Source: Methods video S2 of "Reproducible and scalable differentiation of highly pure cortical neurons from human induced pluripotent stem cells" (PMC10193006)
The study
The authors give a step-by-step protocol for turning human induced pluripotent stem cells into cortical neurons. Early neural precursor cells (NPCs) are plated as one dense round spot per well of a coated 6-well plate, where they are grown to form neural rosettes.

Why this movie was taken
It demonstrates the split done around day 20-23 of differentiation. The spot is incubated 30-60 min at 37°C with Neural Rosette Selection Reagent (NRSR), a reagent designed to dislodge rosettes; the reagent is then replaced by medium and the operator works inside the spot by hand with a pipette tip, with the instruction not to touch the "shoulder" or cells outside the spot. Unstained cells, single view, no fluorescent marker; probably a dissection microscope (not stated for the movie). On-screen labels mark the rim of the spot, its "shoulder" and the NPCs in the center. Cell line, frame interval and scale are not given; the footage may be edited.

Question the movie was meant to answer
How do the different regions of the spot behave when the cell layer is worked with a pipette tip after NRSR?

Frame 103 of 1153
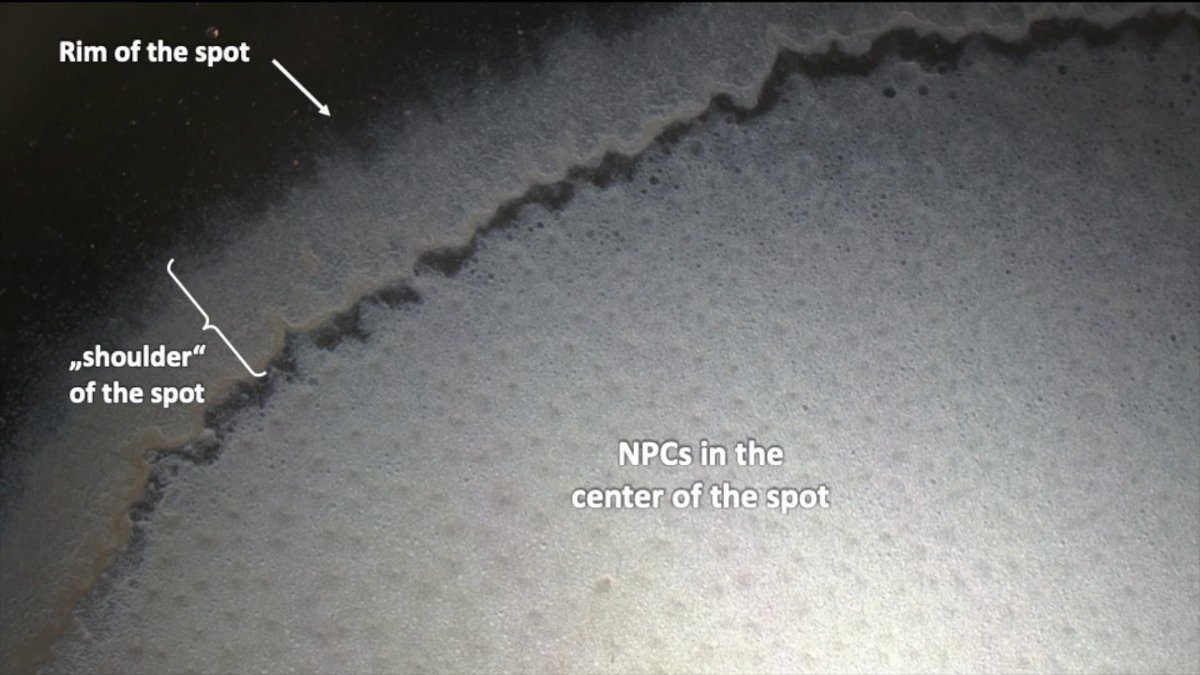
The system is a dense sheet of human cortical NPCs, early neuroepithelium grown from iPSCs as one round spot. In such cultures, NPCs typically polarize into rosettes, with their apical ends joined by N-cadherin-based junctions around a small lumen and the sheet anchored to the coating, largely through integrins. In other iPSC cultures, NRSR selectively detached rosettes from the dish [PMC4148335], so it presumably weakens attachment to the dish more than cell–cell adhesion. Working the layer with a tip will test which regions still hold to the dish, and whether the cells come away as a sheet, clumps or single cells.

At this point the central NPCs still form a broad, nearly continuous layer. Its many scattered, faint dark patches are probably rosettes, though lumens cannot be resolved without a marker. Along most of the visible arc the center has already parted from the shoulder: a jagged, dark cell-poor cleft follows their boundary, and the shoulder faces it with a crisp, lighter lip. Toward one end of the arc the cleft narrows and fades, and the center still meets the shoulder directly, so the separation is incomplete. Tension in the sheet may have opened this cleft once adhesion weakened, but a single frame cannot exclude earlier scoring with the tip. The small dark pits in the center near the cleft may be further points of loosening. The shoulder remains a coherent band, thinning outward at the rim into scattered cells, but its grip on the dish is still untested.

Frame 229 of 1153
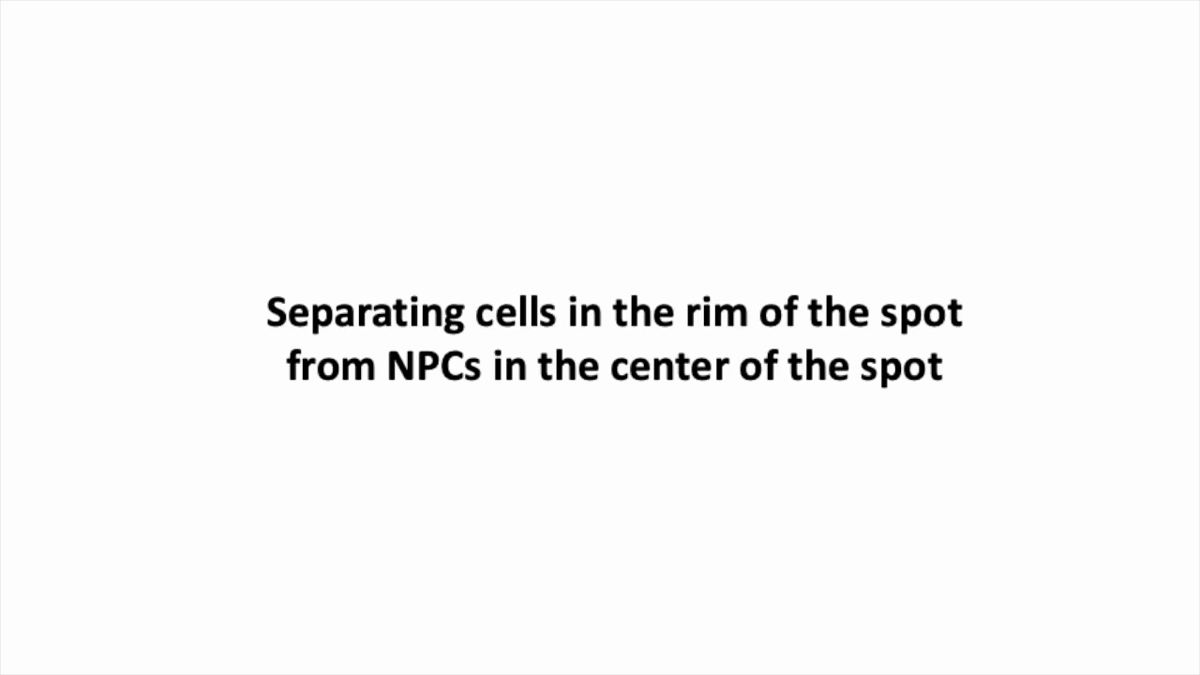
The NPC sheet shows no visible change over this interval. The center, cleft and shoulder kept the same outlines while they were in view, with no further widening of the cleft or lifting of the central layer. That view was a held still, so it cannot show whether the tissue was mechanically stable.

The cells are now replaced by a title card announcing the separation of rim cells from the central NPCs, so the handling step comes next. Because the cleft was shown before this card, it more likely opened during the NRSR treatment than by tip scoring, but edited footage may not keep the true order. If so, the boundary would be a natural weak line, probably where loosened, cohesive neuroepithelium pulls away from a better-anchored shoulder. The test will be whether the center peels off along this line while the shoulder stays on the dish.

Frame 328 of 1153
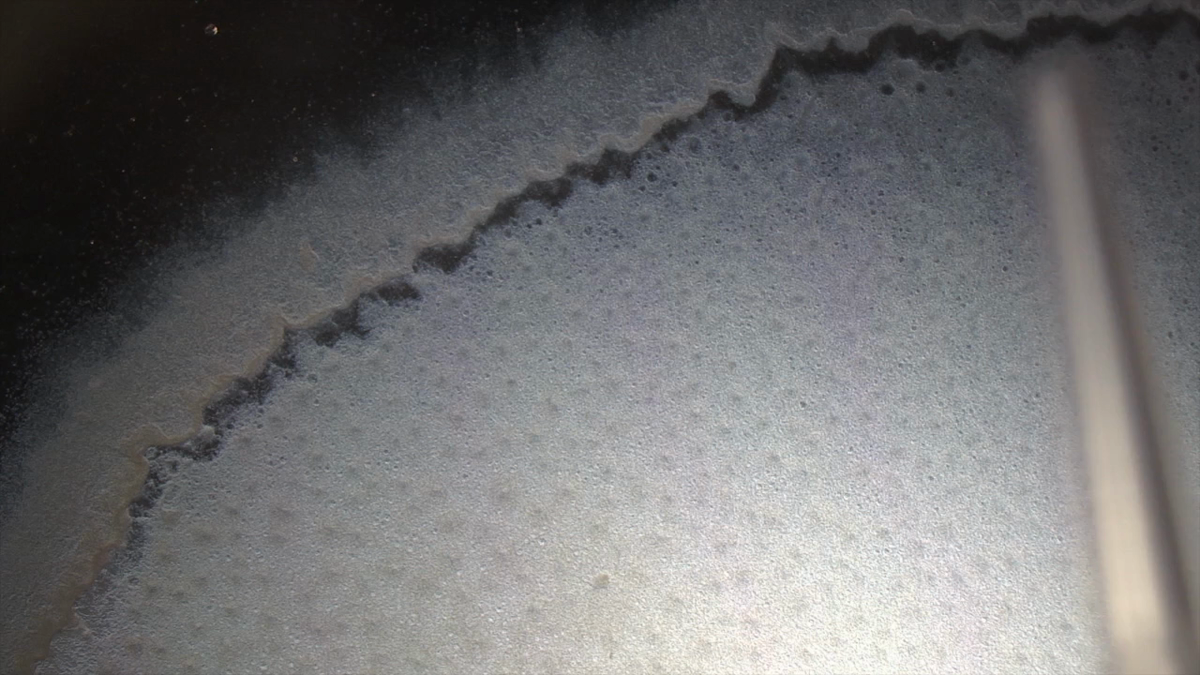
The central NPC layer is about to be loaded mechanically but still lies flat. The pipette tip now reaches over the center to just inside the cleft, blurred as if still above the cells, and no fold, tear or lifted flap has formed around it. The cleft runs well beyond the tip along most of the boundary, with the outline it had before the title card, and its edge is ragged and scalloped rather than a smooth stroke. Toward the far end of the arc it fades, and thin tissue still joins center and shoulder. A separation that opens unevenly along the boundary favors parting during NRSR treatment, although earlier tip passes remain possible.

Small, round, sharp-edged pits crowd the center's margin beside the cleft and thin out inward. They are probably holes where weakly held cells have pulled apart under tension, and some may have merged into the cleft. Deeper in, the layer stays continuous around its regularly scattered, diffuse dark patches, the likely rosettes, so cell–cell cohesion appears largely preserved there. The shoulder also remains a coherent band. Neither region's hold on the dish has yet been visibly tested.

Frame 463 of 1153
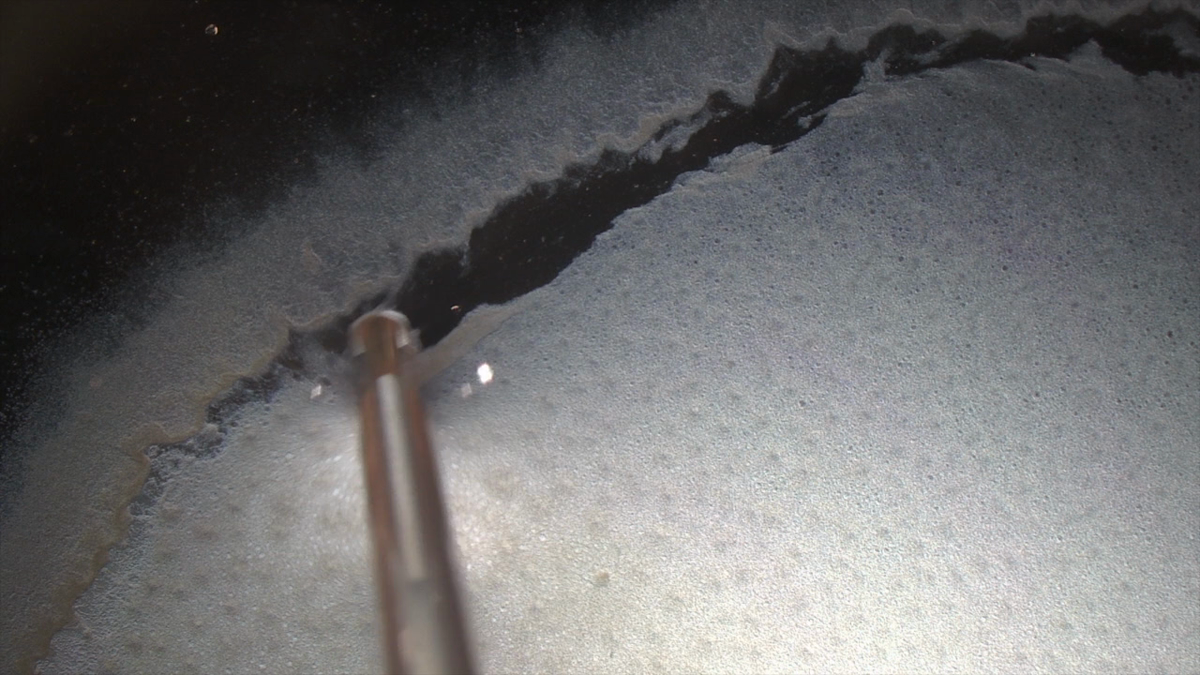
The central NPC sheet is now coming off the dish at its margin, while the shoulder holds. As the tip travels along the cleft, the central edge behind it retreats inward and the gap widens, to roughly one and a half to two and a half times its earlier width. Ahead of the tip, the cleft keeps its old narrow, scalloped form. The gap stays open after the tip passes, and most of the newly exposed dish looks nearly bare, so the cells left as a connected layer rather than one by one. A few ragged shreds remain near the shoulder, where the tissue tore.

Much of the pitted strip beside the cleft is gone from view, and a pale lip borders the new edge, so the margin has probably folded or rolled inward. Deeper rosette-like patches have not shifted, so that tissue apparently remains attached. Weak grip on the coating with preserved cell–cell junctions would explain this peeling. The shoulder's outline is unchanged, but the tip mainly loaded the center, so its stronger anchorage remains an inference. The tip's broader, smoother track also supports the original cleft forming without such a pass.

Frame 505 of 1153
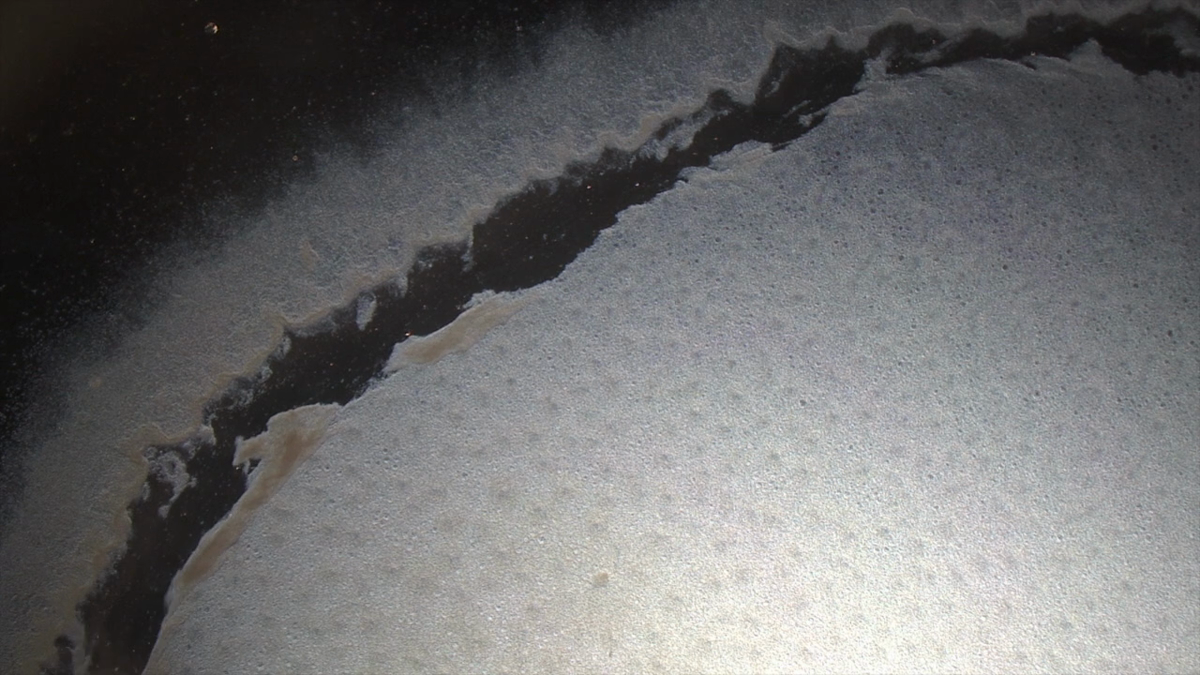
The central NPC margin is now free from the shoulder along the whole visible arc, and it behaves as a cohesive, flexible sheet. The tip completed the separation even where the cleft had faded out and thin tissue still joined the two regions. As it moved out of view, the edge folded back onto the center, leaving smooth, tan flaps without pits or rosette-like patches. These are probably the sheet's turned-over underside, which supports the folding suggested earlier. Over the last moments, a small tab on one flap opens back toward the gap after the tip has passed, so the fold relaxes slightly, through elastic recoil or fluid flow, and has not broken up into single cells.

The gap does not keep widening behind the tip, and the deeper rosette-like patches stay in place. The remaining attachment evidently holds the interior against whatever tension the sheet carries, so peeling still needs an outside push. The shoulder is now loaded indirectly: a shred on its lip is drawn out toward the passing tip as a thin strand, then shortens into a small clump still hanging from the lip. The lip itself does not move, which is consistent with firmer anchorage, although this pull was small.

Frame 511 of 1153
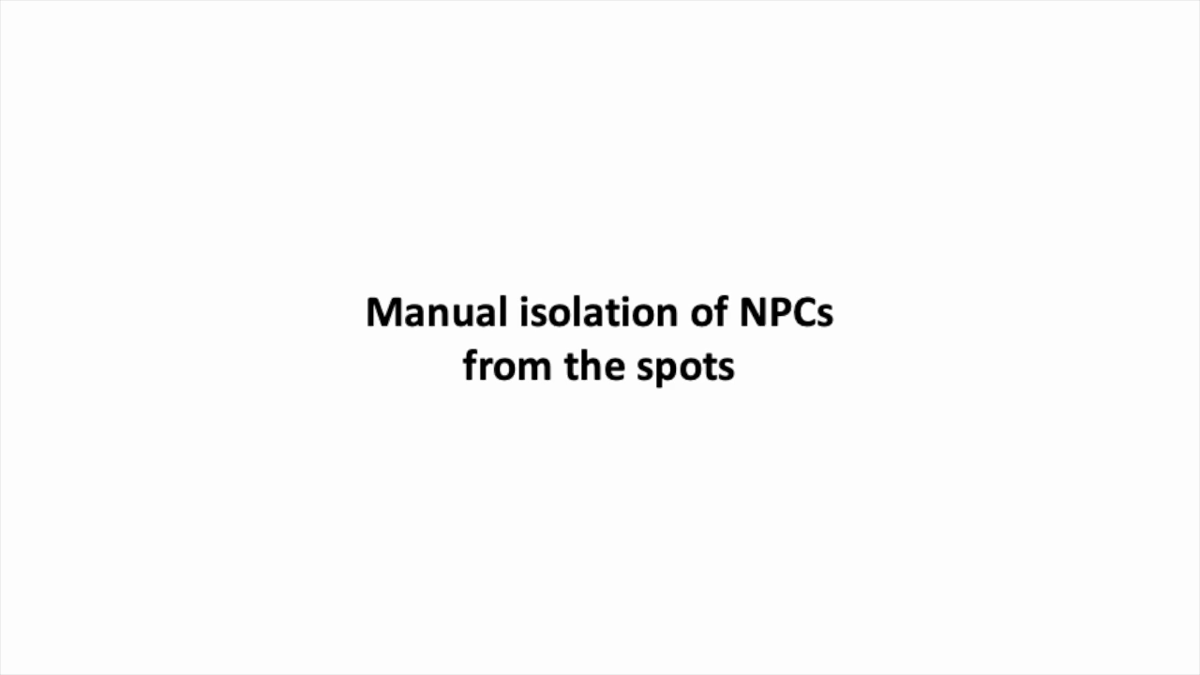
The NPC sheet did not visibly change in the last moments before the footage cuts away. The folded flaps neither opened further nor curled tighter, the gap kept its width, and the rosette-like patches stayed in place. With the tip gone, the freed margin rests in its folded position while the interior stays put. The view is too brief to exclude slow recoil or creep.

A title card now announces manual isolation of the NPCs from the spots, so the next step should load the interior, whose grip on the dish has hardly been tested. If NRSR has weakened matrix attachment there while sparing cell–cell junctions, the center should lift as large sheets or clumps with the rosette-like patches carried along. Patchy tearing would instead point to uneven residual anchorage. Because the center is already cut free along the visible arc, pulling on it should transmit little force to the shoulder there.

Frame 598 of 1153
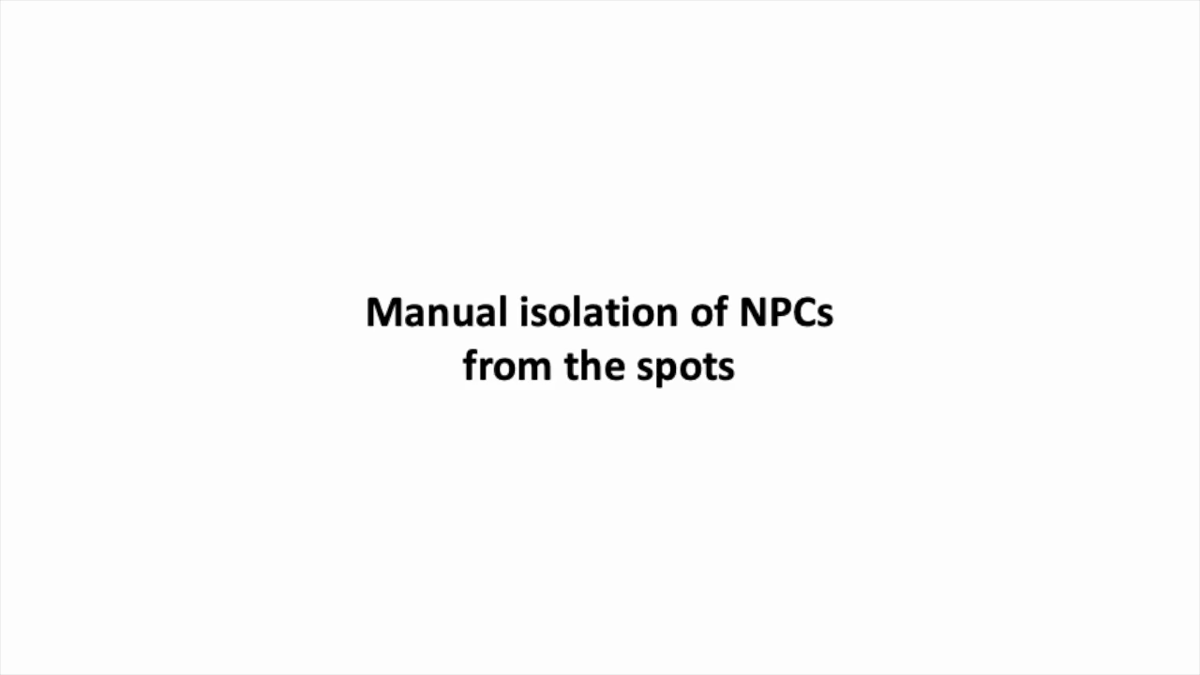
The NPC sheet is out of view for this whole interval, with only the title card showing, so nothing new can be said about its attachment or cohesion. The last evidence remains a central margin freed and folded inward, an interior still in place, and a shoulder that had kept its outline.

The cut also hides how much time passes before the next step. Freed tissue could relax, curl or loosen further in that gap, particularly if any NRSR effect persists. The card's plural "spots" leaves open that a different spot will be shown. Any difference when the cells reappear therefore should not be read as a continuous response to the earlier tip pass. The informative evidence will be how the interior and shoulder move while the tip is visibly loading them.

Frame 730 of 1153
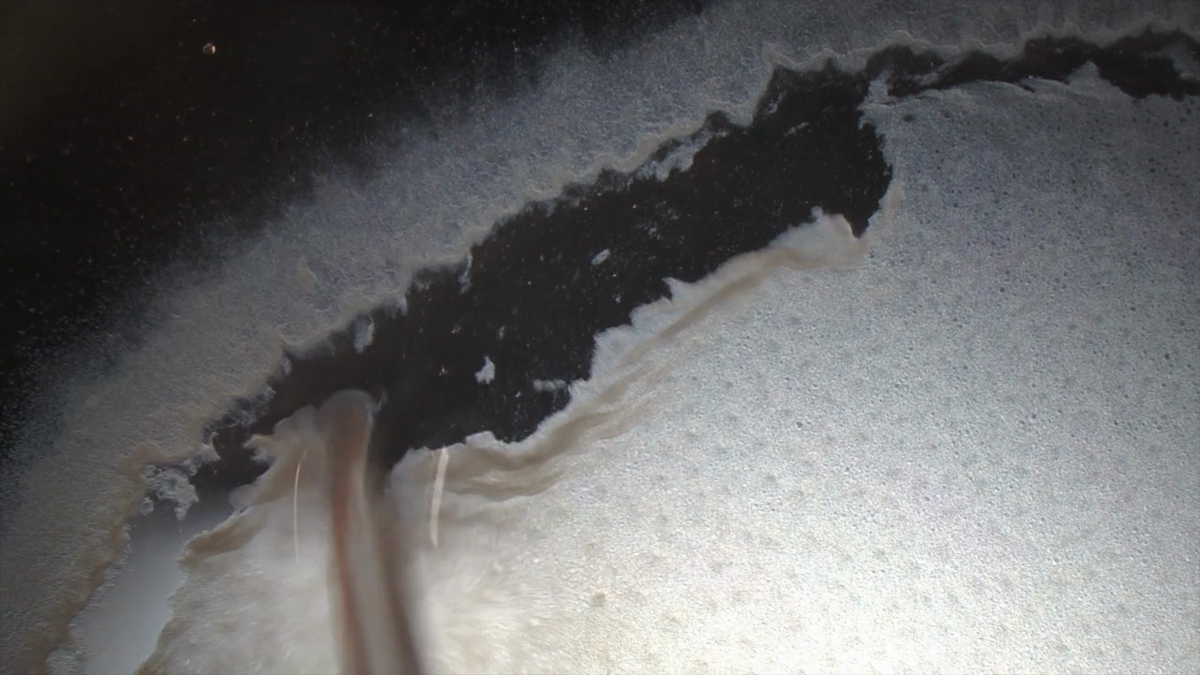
The central NPC sheet now peels from the dish as connected tissue under direct pushing, while the shoulder keeps its outline. Starting at the cleft, the tip tears into the center and then sweeps along its margin. The central edge retreats inward behind it, exposing nearly bare dish with only a few small fragments. Tissue on the far side of the starting tear stays flat and in place, so detachment remains local to the push.

The displaced margin gathers into tan pleats, but rosette-like patches just inward hardly move. The sheet thus buckles instead of sliding as a whole, probably because cell–cell junctions hold while residual matrix adhesion anchors the interior. After the tip passes, a pale, scalloped flap opens partway back over the gap, again suggesting elastic recoil or fluid flow. The tan zones may therefore be overlapped, thickened tissue rather than simply the exposed underside I proposed earlier.

This is the same spot as before the title card: the folded flaps, shreds and rosette-like patches return in the same arrangement, so the freed margin neither unfolded nor curled further across the cut. The shoulder is still not loaded as directly.

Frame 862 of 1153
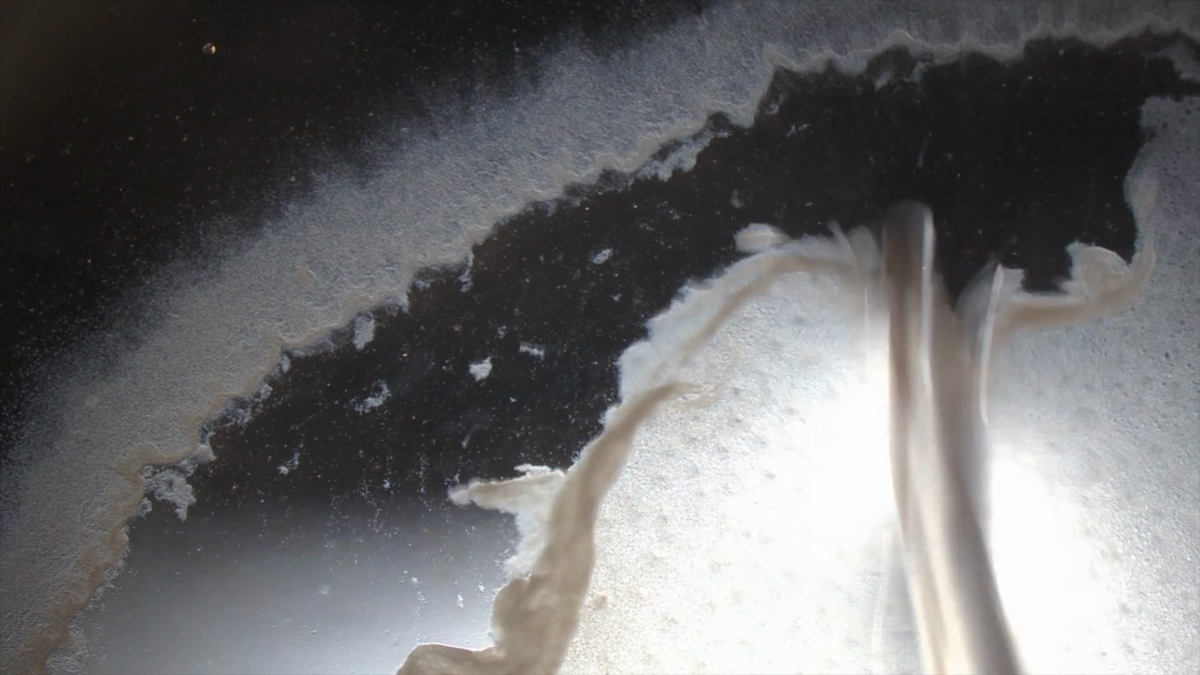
The central NPC sheet keeps peeling as connected tissue, one push at a time, and its separate pleats gather into one thick tan roll. Between passes, the margin stops retreating and its pleats loosen slightly. The next sweep drives it further inward and then along the cleft, where tissue that had stayed flat now also comes away. That tissue was evidently holding only because it had not yet been pushed, so its grip is weak enough for modest force to break.

The exposed dish carries only fragments and fine specks, probably small clusters or single cells left behind, so cell–cell cohesion largely outlasts matrix attachment. Behind the tip, a tab and a pale scalloped flap spread back over the gap, showing that the freed tissue remains pliable. Rosette-like patches persist beyond the roll, where the layer still lies flat.

The shoulder's lip and clinging shreds keep their outlines even as the tip works right beside them, strengthening the case for firmer anchorage without directly testing it.

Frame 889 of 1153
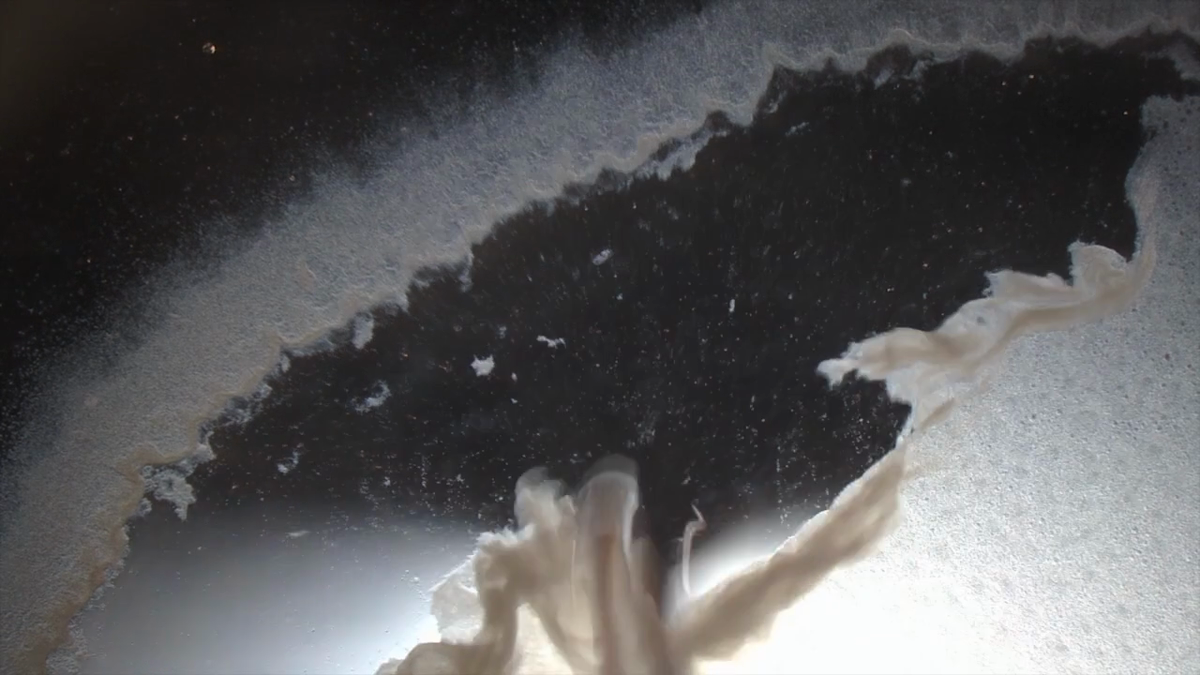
The interior of the NPC sheet is now being tested directly, and it peels as readily as the margin. As the tip drives deeper into the center, a broad tongue of tissue that had lain flat with its rosette-like patches first doubles back over its neighbour, then bunches into thick folds ahead of the tip. The dish it leaves behind carries only fine specks, probably single cells or small clusters. Residual adhesion therefore held the interior at rest but yields to modest force, consistent with NRSR weakening matrix attachment beneath the rosette-bearing tissue too.

The detached tissue stays joined to the undisturbed layer through a long, nearly straight fold, probably drawn taut by the pull. Next to it, a frayed flap stays behind across a sharp notch, suggesting a local tear: cohesion is strong but not unlimited. Whether individual rosettes remain intact inside the folds cannot be seen. Beyond the fold, patches keep their places, and the shoulder's outline is unchanged, though the tip is now working far from it.

